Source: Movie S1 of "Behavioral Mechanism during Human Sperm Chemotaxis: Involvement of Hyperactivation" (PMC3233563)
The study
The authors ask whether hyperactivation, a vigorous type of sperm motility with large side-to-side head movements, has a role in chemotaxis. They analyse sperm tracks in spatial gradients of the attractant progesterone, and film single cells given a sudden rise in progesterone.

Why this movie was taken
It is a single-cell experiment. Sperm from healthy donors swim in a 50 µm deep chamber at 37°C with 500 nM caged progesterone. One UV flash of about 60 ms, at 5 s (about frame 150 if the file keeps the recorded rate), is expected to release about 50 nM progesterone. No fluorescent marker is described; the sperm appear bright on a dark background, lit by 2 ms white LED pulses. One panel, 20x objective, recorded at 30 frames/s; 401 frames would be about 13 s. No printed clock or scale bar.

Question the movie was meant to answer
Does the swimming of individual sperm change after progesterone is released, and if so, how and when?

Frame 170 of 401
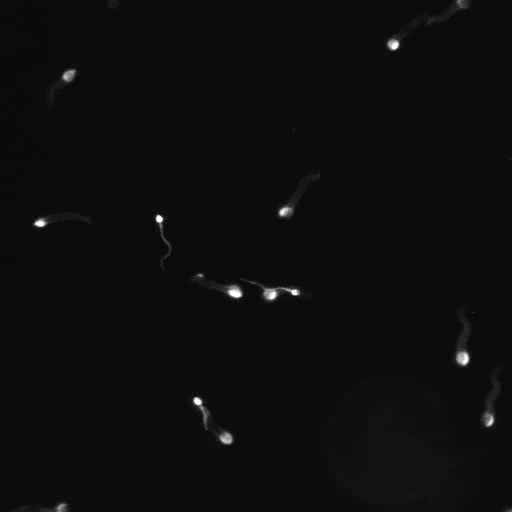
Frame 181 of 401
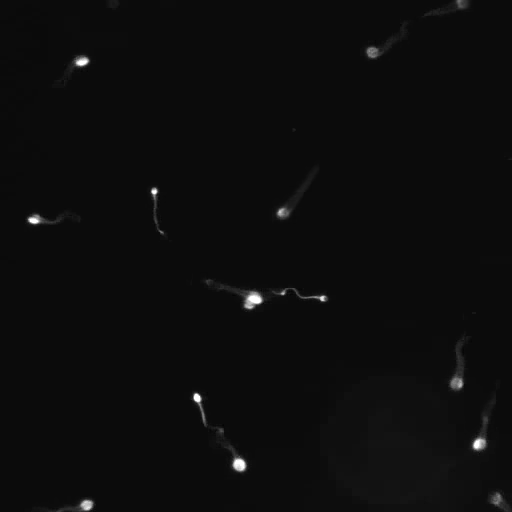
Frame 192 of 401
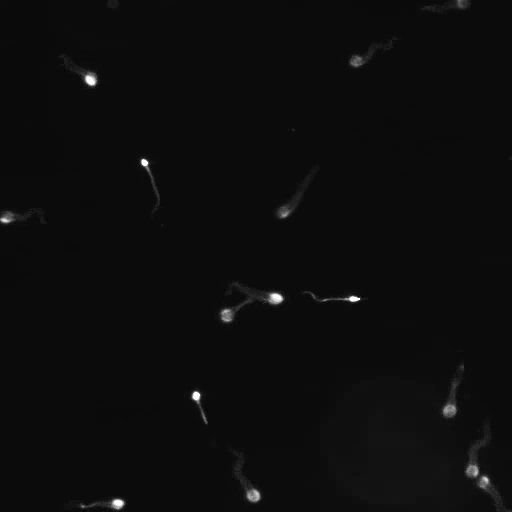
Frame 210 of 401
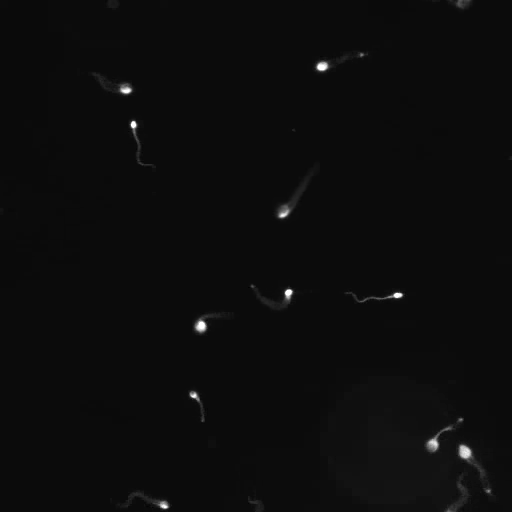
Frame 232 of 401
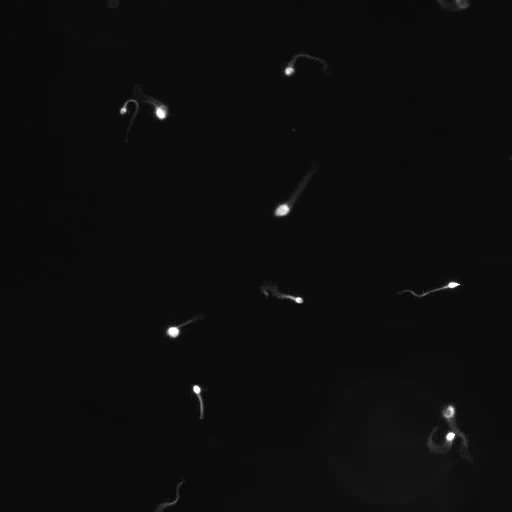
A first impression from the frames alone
Turns and strong bends begin only after a silent delay and are spread over about 0.5 to 2.3 s after one field-wide flash. Seen: the glow of the uncaging light spans frames 167-169 and reaches the whole field. No free swimmer turns in the first 0.4 s, then seven change one by one, with no obvious spatial order. Before the flash, no free swimmer turned sharply. Known: progesterone can raise sperm calcium within about a second. Inference: the delay is longer than simple CatSper opening needs, so it may be set by slower calcium build-up, by capacitation state, or by adaptation. In the adaptation case, a rise in attractant first holds swimming straight and turning follows as the cell adapts, which would suit steering up a gradient. The movie cannot separate these because the baseline turning rate is already near zero.

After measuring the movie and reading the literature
Sperm turn after a delay following progesterone release
After one light flash meant to release progesterone, seven of eleven free-swimming human sperm followed in this one movie bent sharply, turned or stopped one after another between about 0.4 and 2.2 seconds later, as the authors of the movie already reported and drew for six of them.

Human sperm were given one sudden rise in progesterone. The first reader saw no turns for about 0.4 s, then seven cells changing one by one. The cause cannot be tested here: there is no flash-only control, calcium signal or second movie. What can be tested is the timing, and it largely holds. Of 11 free swimmers followed, 7 changed between about 0.4 and 2.2 s after the flash. A fixed rule found five of these among eight scorable cells; two were read by eye.

The glow fills frames 167-169 and covers the field. Before it, about 36 cell-seconds hold no genuine turn, the only flags being edge tracking errors, and five sham flash times give no onsets. Afterwards the upper-left cell turns first (track 178, fold 183), then the blurred central cell stalls, the lower-right cell throws a hairpin, and the upward, bottom-left, upper-right and leftward cells bend between about 210 and 238.

Several measurements limit this. The first cell's track departs at 0.37 s, so the silence is short and strictly holds for six of seven. Two responders have little or no pre-flash baseline. Of four cells without a counted response, two left the scorable area within about 1.2 s and two kept straight. Losing cells early also biases latencies short. Four of seven responders had a neighbour close at or just before onset, although other close passes produced no turn and three cells turned alone.

None of this is new. The paper reports a delayed turn as the feature common to responders, mean 2.2+/-0.3 s, in 37% of 75 tracks. Its Figure 3 draws this movie's tracks with the flash point, and six of the seven cells match it. Its model holds swimming straight during a rise and lets turning follow, and it says the data cannot decide whether the phases are linked. The reader's adaptation idea is thus close to the authors' own, with the same caveat.

I favour an ordinary account of the delay, as inference. CatSper responds without measurable latency, but calcium lags behind voltage; cells of different sensitivity would reach a bending threshold at different times. Tethered sperm change their beat within 0.5 s of uncaging, so the delay may hide subtle changes that head tracks miss.

Verdict: timing confirmed in this one field, cause untested, already in the source paper. Only a seven-cell latency list is left.

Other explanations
1. Adaptation (turns first suppressed, then released), about 10%. For: it is close to the paper's own model. Untestable here: baseline turning is zero, so suppression cannot be seen; the authors say the data cannot separate linked from independent phases.
2. UV light, heat or by-products of uncaging, about 10%. For: no flash-only control in the movie or described in the Methods I read. Against: only indirect; the other uncaging study also used UV, and I saw no flash-only control in the passages I read.
3. Collisions, about 7% as a general cause. For: 4 of 7 responders had a tracked neighbour within 45 px at or shortly before onset: #9 with #4 (13 px at 218, the onset of #9), #7 with #6 (overlapping at 181), and #2 (neighbour within 45 px from 202). Against: #5 passed 3 px from #6 at 166 and kept straight; #7 and #9 passed at 16 px before the flash (frame 140) and kept straight; 3 of 7 (#4, #1, bottom-left) turned with no tracked cell near. It could have set the timing in #9.
4. Spontaneous behavioural switching, about 3%. For: unstimulated human sperm elsewhere switch about 6.4 times per minute. Against: that predicts about 4 switches in 36 pre-flash cell-seconds and no sharp turn was seen, though mild switches might not count as turns.

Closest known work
Nearest: PMC3233563 (source, opened): same movie, same delayed turns, same adaptation-type model. Left as new: only a per-cell latency list for seven cells and one unplotted responder.
PMC5680276 (opened by passages): caged progesterone (1 uM, 100 ms UV) on tethered human sperm slows the beat and enhances rotation within 0.5 s; tethered cells, no delayed turn scored.
PMC12458478 (opened by passages): progesterone voltage and calcium rise without measurable latency, calcium peaks later; no swimming read-out in the passages read.
PMC6736438 (opened by passages): free human sperm switch behaviour spontaneously (6.4/min) and form J-shaped arrests like the hairpins here; 300 nM progesterone recorded after 1-2 min, so no latency.
PMC4365479 (opened by passages): near-constant sensing-to-response delay in Ciona sperm; different animal and gradient.
PMC5972555 (opened by passages): single-cell variation in progesterone calcium responses; no swimming latency seen.

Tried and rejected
- First tracking script failed on an array-shape error; redone.
- Automatic onset could not score the upper-right or bottom-left cells (short baseline, edge); read from frames.
- Apparent pre-flash turns in tracks 5 and 9 were edge errors.
- The left cell with a still, arched tail starts beating at frame 180, 0.4 s after the flash, and moves off. It had changed shape before the flash in the supplied frames, so it is not counted; if it were a response, it would go against a silent first 0.4 s.
- Rising head jitter before the flash in some tracks accompanies loss of focus around frames 120-135 in the supplied frames; not used.
- Spatial order of latencies: not tested, seven cells are too few, so 'no obvious spatial order' stays unverified.

